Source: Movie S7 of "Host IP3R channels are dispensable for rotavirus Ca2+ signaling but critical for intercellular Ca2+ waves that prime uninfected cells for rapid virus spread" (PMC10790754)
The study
The authors infect cultured cell monolayers with rotavirus, film cytosolic calcium live, and test what host calcium channels and the purinergic (ADP) receptor P2Y1 do in calcium signalling and virus spread.

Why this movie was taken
It compares LLC-MK2 cells (rhesus monkey kidney) with the same line given human P2Y1 by lentivirus. All cells express the calcium sensor GCaMP6s (green, brighter when calcium rises). The virus, SA11-mRuby, makes infected cells express mRuby (red; yellow or orange where it overlaps green). Four panels: top left, LLC-MK2 mock-inoculated; top right, LLC-MK2 with virus; bottom left, LLC-MK2+P2Y1 mock; bottom right, with virus. The bottom-right label reads only "LLC-MK2 SA11-mRuby", but from the caption and layout it is presumably LLC-MK2+P2Y1. The printed clock runs from 4.0 to 16.7 hours, presumably after infection, over 158 frames (about 5 min apart, if evenly spaced). Scale bars 50 µm.

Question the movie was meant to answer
How does calcium behave over time, in single cells and across groups of cells, with or without virus and with or without added P2Y1?

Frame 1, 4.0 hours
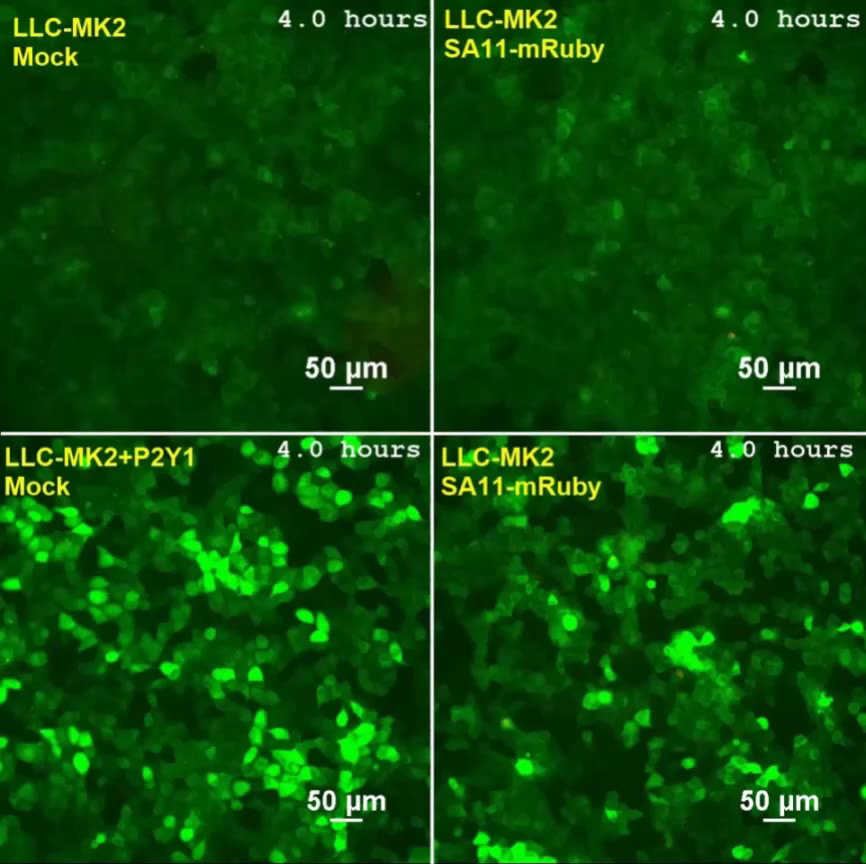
These kidney epithelial cells keep cytosolic calcium low by pumping it into the ER and out across the plasma membrane, so opening ER or plasma membrane channels gives a rise that GCaMP6s reports. From other work, rotavirus disturbs this balance through NSP4, a viroporin that leaks ER calcium and thereby triggers store-operated entry. Infected cells can also release ADP, which activates P2Y1 on neighbours and, through Gq, PLC and IP3, empties their ER stores, spreading an intercellular calcium wave. Adding P2Y1 to LLC-MK2 cells tests whether the receptor lets uninfected neighbours answer that signal.

At 4.0 hours infection is barely detectable: the inoculated monolayers show only a few faint specks of possible mRuby, so little viral reporter protein has accumulated. Both parental monolayers are dim and fairly uniform, consistent with resting calcium. Both P2Y1 monolayers are patchy, with very bright cells, often in clusters, among dim ones. Because mock cells show this too, virus cannot be the cause. Clusters probably include sister cells that inherited high sensor expression, though tonic P2Y1 signalling from ADP the cells release themselves could contribute. One frame cannot separate sensor amount from calcium, so changes within each cell over time will be more telling than brightness between lines.

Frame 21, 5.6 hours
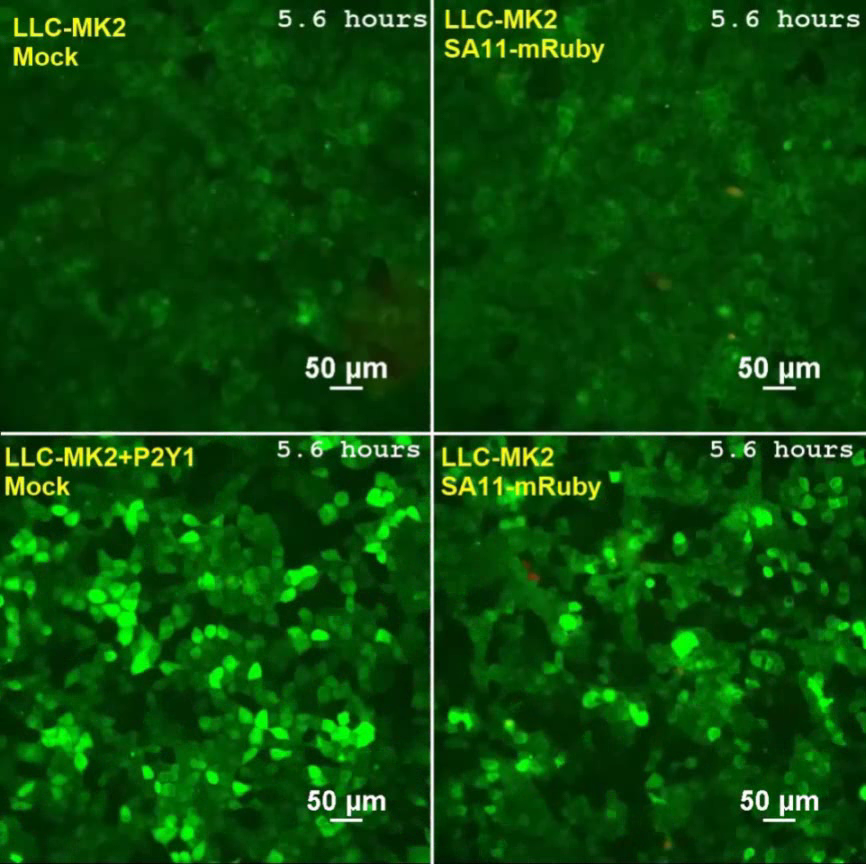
P2Y1-expressing cells are signalling spontaneously: in the mock monolayer, cells and small clusters brighten and fade from one sample to the next. Part of the patchiness is therefore changing calcium, but many cells stay relatively bright throughout, so uneven sensor expression remains a real part of it. Probably ADP from the cells themselves activates the added receptor, since parental mock cells stay nearly quiet. One mock group just over 100 µm across flares twice at the same site, at 4.7 and 5.1 hours.

The inoculated P2Y1 monolayer signals more strongly. At 4.3 hours a region about 350 µm long saturates for a single sample, with no evident mRuby. Then neighbours around one spot fire repeatedly over 100 to 145 µm, at 4.5, 4.7 and 5.2 hours, and partly at 5.4, going dim between bursts. Faint mRuby emerges at the centre from about 4.8 hours, so this infected cell probably began releasing ADP before its reporter was obvious. The recurring mock group warns that repetition alone does not prove a viral source.

In the inoculated parental monolayer, a cell that brightens at 4.5 hours later becomes faintly mRuby-positive, but its neighbours show no comparable rise, as expected of LLC-MK2 cells, which lack P2Y1 (PMC11740935).

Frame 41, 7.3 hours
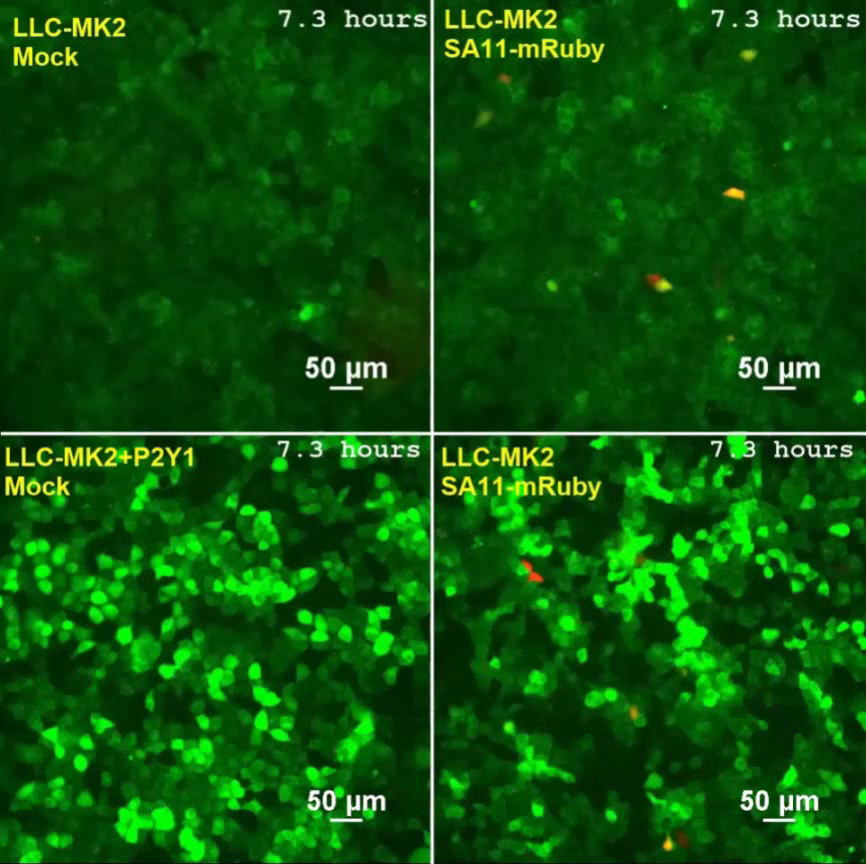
Rotavirus gene expression is now climbing in individual cells, and calcium dysregulation stays largely confined to them in the parental monolayer. There, mRuby strengthens in the first positive cells and appears in a few others. Several combine it with a strong GCaMP6s signal, as expected if NSP4 is leaking ER calcium and store-operated entry follows, while the cells around them stay dim.

With P2Y1, neighbours take part. Cells around the first infected cell flare once more at 5.7 hours. At 6.9 hours a cell just becoming mRuby-positive in the lower centre lies within a saturated patch of neighbours about 160 µm long, which is gone by 7.0; one sample earlier, the cell itself was calcium-bright with little response around it. That order fits ADP building up or being released after the infected cell's own calcium rise. By 7.3 hours, a connected region of bright cells some 300 µm long spans the monolayer, much of it dimmer at 6.7, with a faintly mRuby-positive cell in its upper part.

The mock P2Y1 monolayer also flares widely at 5.9 hours, including the site about 100 µm across that fired at 4.7 and 5.1, dim by 6.2. Flare size alone does not identify a viral source.

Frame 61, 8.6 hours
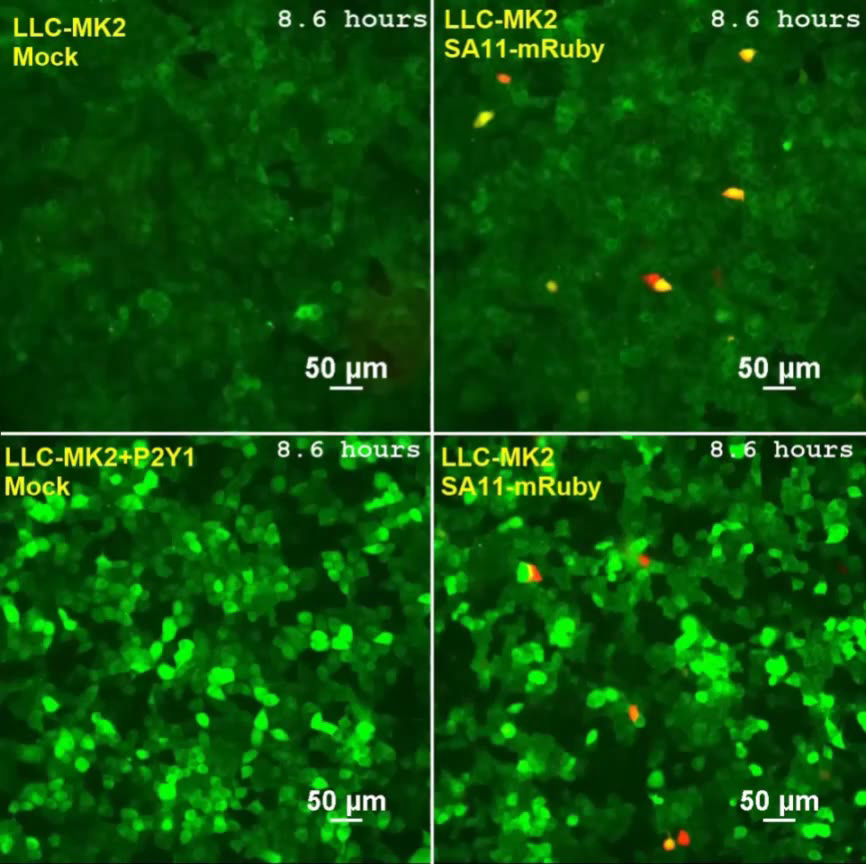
Infected cells now look like repeating ADP sources in the P2Y1 monolayer. At 7.4 hours the leftmost infected cell gains GCaMP6s signal at the centre of a saturated group about 200 µm across, which is gone one sample later; this is the site that fired repeatedly from 4.5 to 5.7 hours. Beside the lowest mRuby-positive pair, patches of neighbours roughly 100 to 120 µm across fire at 7.8, again at 8.4, and in a tight patch at 8.5, with weaker episodes at 7.4 and 8.2. Each clears within about one sample. Recurrence at infected cells fits pulses of ADP that empty neighbours' ER stores through P2Y1, which then refill. Mock P2Y1 cells also have a site that flares again here, at 7.4, 7.8 and 8.4 hours, but its groups are smaller. A region about 270 µm across also fires at 8.5 in the inoculated layer without evident mRuby, where the 4.3-hour response lay.

In the parental monolayer, infected cells signal in pulses: one GCaMP6s-bright cell fades by 8.1 hours and brightens again by 8.6, and another leaves mainly mRuby visible before its calcium signal returns. That suggests repeated release and clearance, probably NSP4-driven. Their neighbours stay dim. mRuby intensifies mostly in already-positive cells, so this is viral protein accumulation, not clear spread.

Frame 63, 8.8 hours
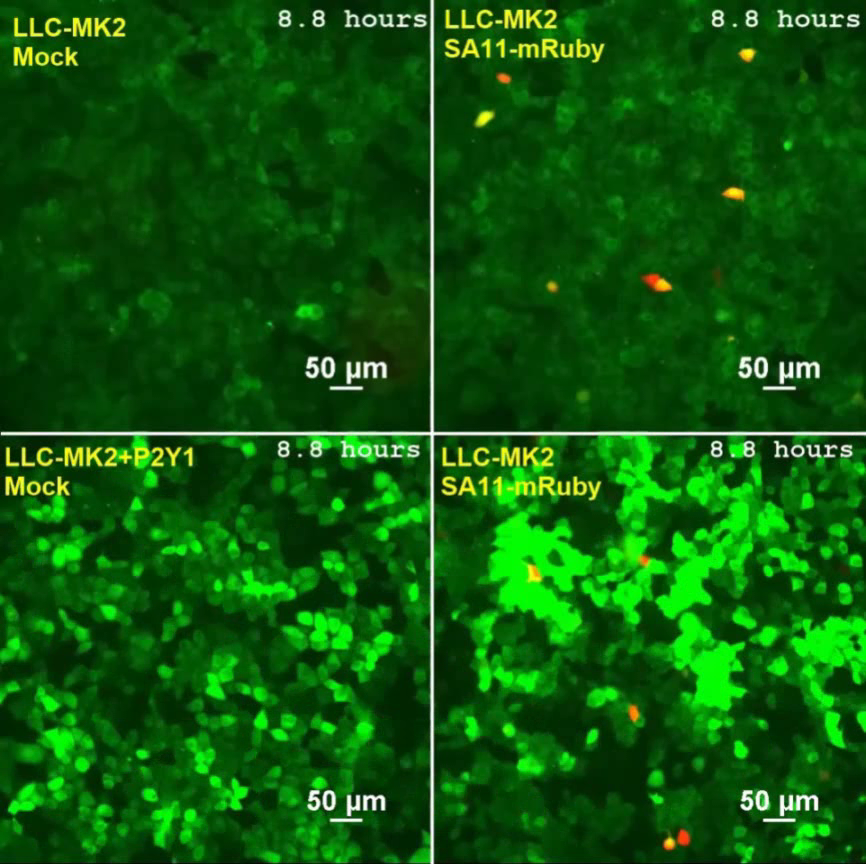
An infected cell has probably just released a strong pulse of ADP, and its P2Y1-bearing neighbours have answered together. At 8.7 hours the leftmost mRuby-positive cell has little GCaMP6s signal and its surroundings are dim. By 8.8 it has regained calcium signal at the heart of an intensely bright group roughly 160 µm across. Source and neighbours rise within a single sampling step, so the frames cannot show which fired first, but the same centring was seen at 5.2 and 7.4 hours, which makes this cell a likely source rather than a bystander.

Other large groups flare too. One, to its right, was already bright and has expanded and intensified, with only a faint speck of possible mRuby at its edge. It may surround an early infected cell, be recruited by relayed ADP, or fire spontaneously. Cells around the lower mRuby-positive cells stay quiet, so release is probably episodic and unsynchronised.

Mock P2Y1 clusters keep shifting without reaching this extent or brightness here. Parental infected cells change signal modestly, and their neighbours stay dim.

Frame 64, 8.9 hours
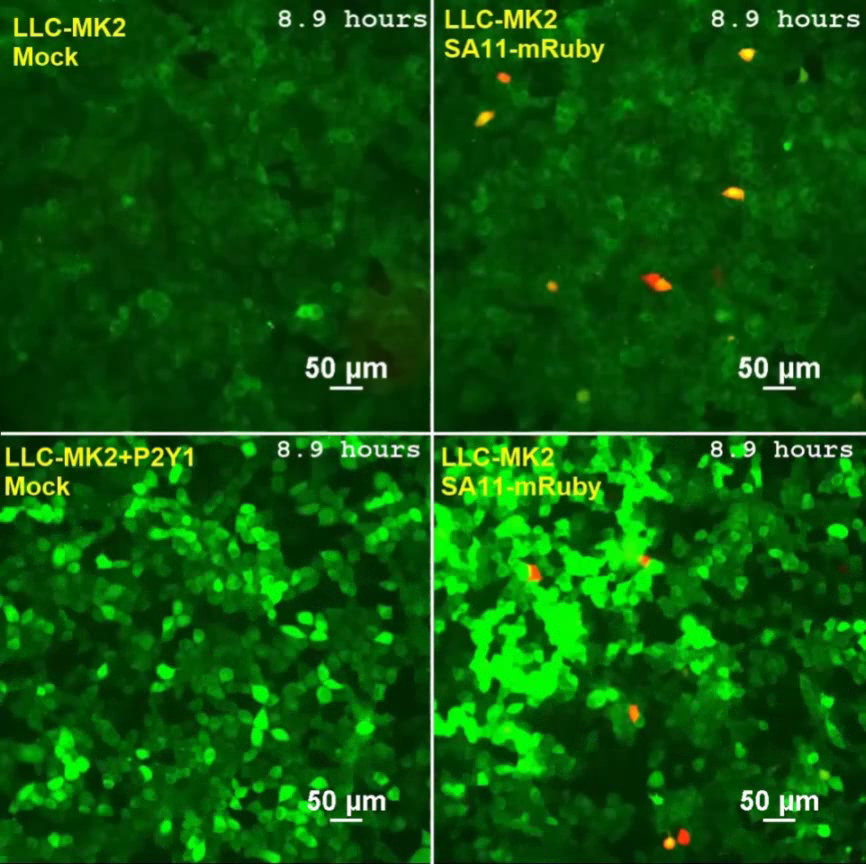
The calcium response is short-lived where it was strongest, while cells farther out have now switched on. In the inoculated P2Y1 monolayer, the leftmost infected cell has lost much of its GCaMP6s signal, leaving mainly mRuby, and many of its closest neighbours have dimmed. Bright cells now lie to its left and form a broken ring, roughly 180 µm across, on its lower side. Newly active cells extend lower still.

This outward shift fits ADP spreading or being relayed while the first responders clear calcium and their P2Y1 desensitises or ER stores refill. However, the ring has its own dim centre with no evident mRuby, and a faintly mRuby-positive, calcium-bright cell sits within the active cells at the monolayer's left edge. A second infected source, or a separate wave, could therefore explain the shift, and known intercellular waves usually pass faster than this sampling.

Cells around the upper infected cell brighten too, while the large groups to the right mostly fade. Mock P2Y1 cells only reshuffle their scattered activity. One parental infected cell also loses calcium signal, without engaging its neighbours.

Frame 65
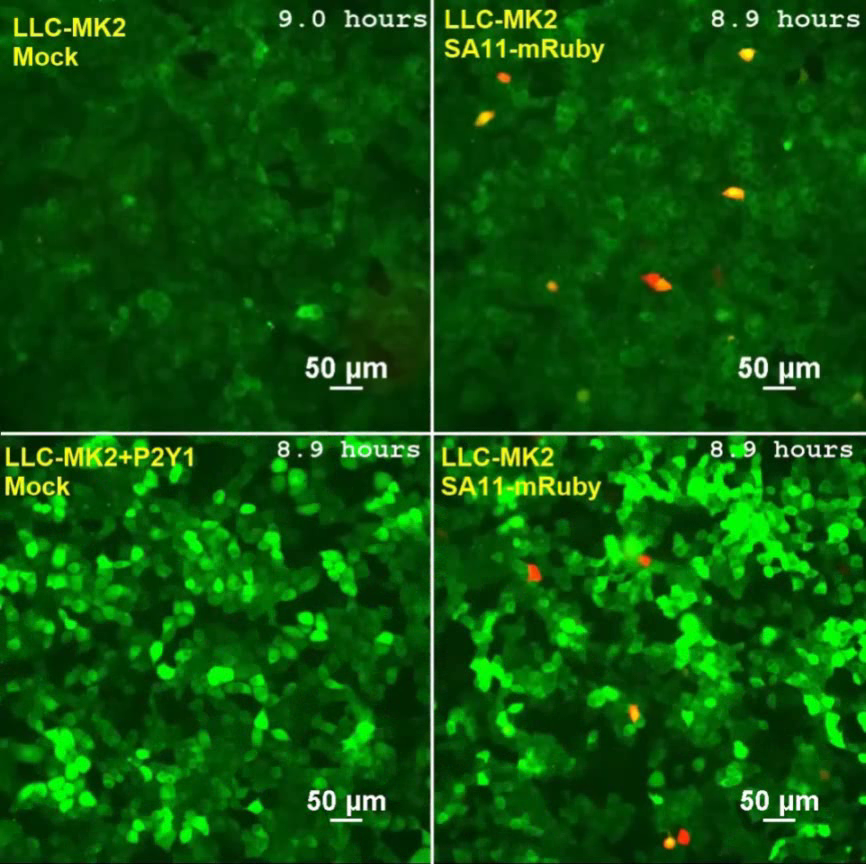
The calcium rise around the leftmost infected cell has largely been cleared. In about one sampling step, the broken ring has shrunk to scattered bright cells, and the group below it has mostly dimmed. Such rapid recovery means the brightness was calcium rather than high sensor expression. SERCA and plasma membrane pumps probably clear it as ADP is degraded and P2Y1 desensitises. The infected cell, now almost purely mRuby, is also quiet.

Activity has moved elsewhere: a group roughly 150 µm across has lit up in the upper right, with no evident mRuby-positive cell inside it. Relayed ADP, an early infected cell or spontaneous firing could explain it. I see no continuous front beyond the old ring, which weakens my outward-spread reading.

Near the upper infected cell many responders fade, but one adjacent cell stays bright. The lower central infected cell gains some GCaMP6s signal without clearly recruiting neighbours. Mock P2Y1 clusters reshuffle, and both parental monolayers barely change.

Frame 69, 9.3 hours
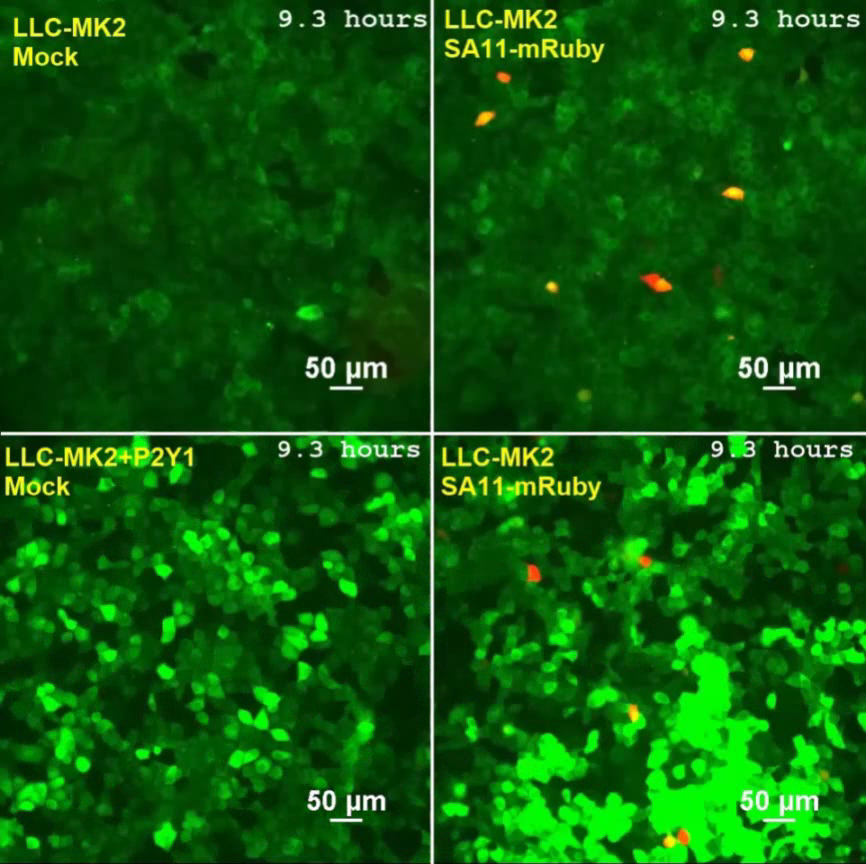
The P2Y1-bearing cells around the lowest infected pair have mounted the largest coordinated calcium response so far, probably to repeated ADP release. A patch of neighbours about 110 µm across flares beside the pair at 9.0 hours and is dim by 9.1. The area is still fairly quiet at 9.2, but by 9.3 intensely bright cells extend about 300 µm above the pair and, in two main patches, about 500 µm sideways. Such reach suggests strong release, relay between neighbours, or both. The origin remains uncertain, because everything rises within one sampling step and a weakly mRuby-positive cell at the right edge brightens at 9.2.

In the mock P2Y1 monolayer, a ring about 135 µm across with a dim centre appears at 9.1 and is gone by 9.2. Rings therefore need no virus, which further weakens my reading of the 8.9-hour ring as spread from an infected cell. It forms at the mock site that also flared at 4.7, 5.1, 5.9, 7.4 and 8.4 hours, so an uninfected cell or small group, perhaps stressed and leaking nucleotide, can also be a repeating source.

Parental infected cells fluctuate individually while their neighbours stay dim.

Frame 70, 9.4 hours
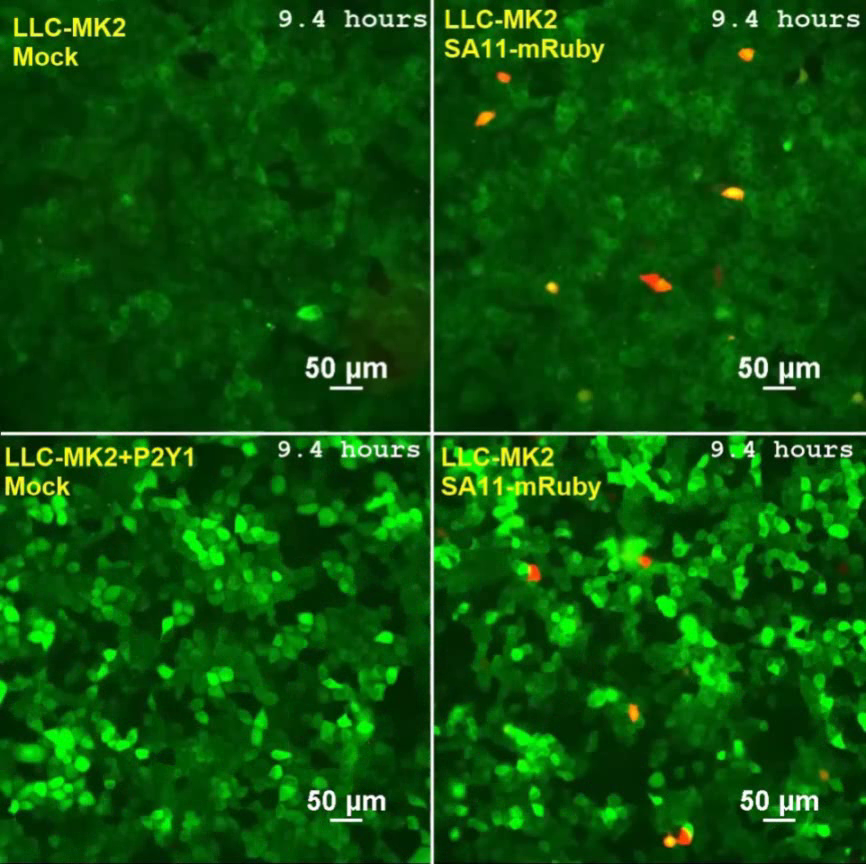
The P2Y1-bearing cells have cleared the large calcium rise within about one sampling step, and activity has moved to cells that largely sat it out. The area above the lowest infected pair, nearly saturated at 9.3 hours, is now mostly dark with scattered bright cells; only its upper end and a patch to its left stay moderately active. Pumps probably removed the calcium, while P2Y1 desensitisation and depleted ER stores may leave these cells briefly refractory.

Meanwhile, many cells across the upper half of this monolayer brighten, including some beside the upper infected cell and one touching the leftmost. ADP spreading or relayed from below could recruit them, but they are scattered without a continuous front, so local release or spontaneous firing fits too.

The lower central infected cell loses GCaMP6s signal along with its immediate neighbours. Mock P2Y1 cells reshuffle, with a cluster brightening at lower left. In the parental monolayer, one infected pair shifts toward mRuby alone, while neighbours stay dim.

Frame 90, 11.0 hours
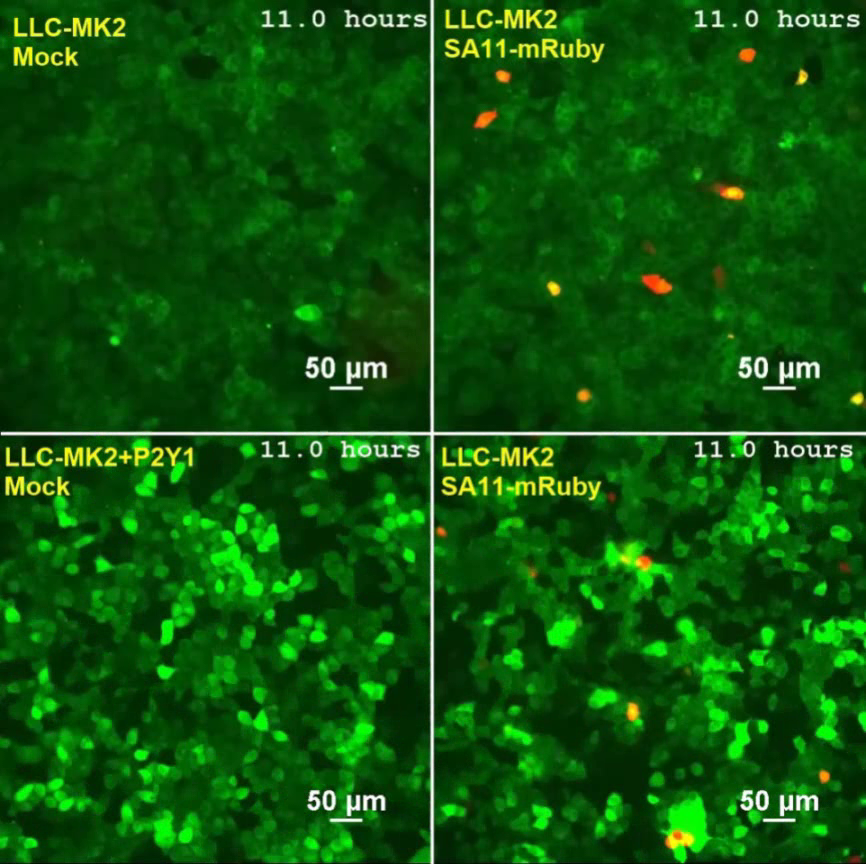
The lowest infected pair keeps behaving like a pulsatile ADP source. The pair and a patch of P2Y1-bearing neighbours are bright in GCaMP6s together at 9.8 hours, again over about 100 µm at 10.4, quiet by 10.8, and both bright again by 11.0. A weaker pulse at 10.1 brightens the pair with few neighbours. This repeated pairing of source and neighbours supports P2Y1 signalling more strongly than any single flare, though the frames cannot show which rises first.

A faintly mRuby-positive cell at the left edge, already calcium-bright at 8.9 hours, is bright within active neighbours at 10.0 and 10.2 as its mRuby strengthens. An infected cell can therefore signal before its reporter is obvious, as the leftmost cell did at 4.5 hours, so earlier flares without mRuby could have hidden sources. Mock P2Y1 clusters still flare, however.

The leftmost infected cell regains calcium signal by 10.7 to 10.8 hours with only a few neighbours bright, then abruptly loses most of its mRuby by 11.0, probably through lysis or detachment. A bright cell beside the upper infected cell becomes mRuby-positive, from either local spread or late first-round infection. Parental cells also gain mRuby, while their neighbours stay dim.

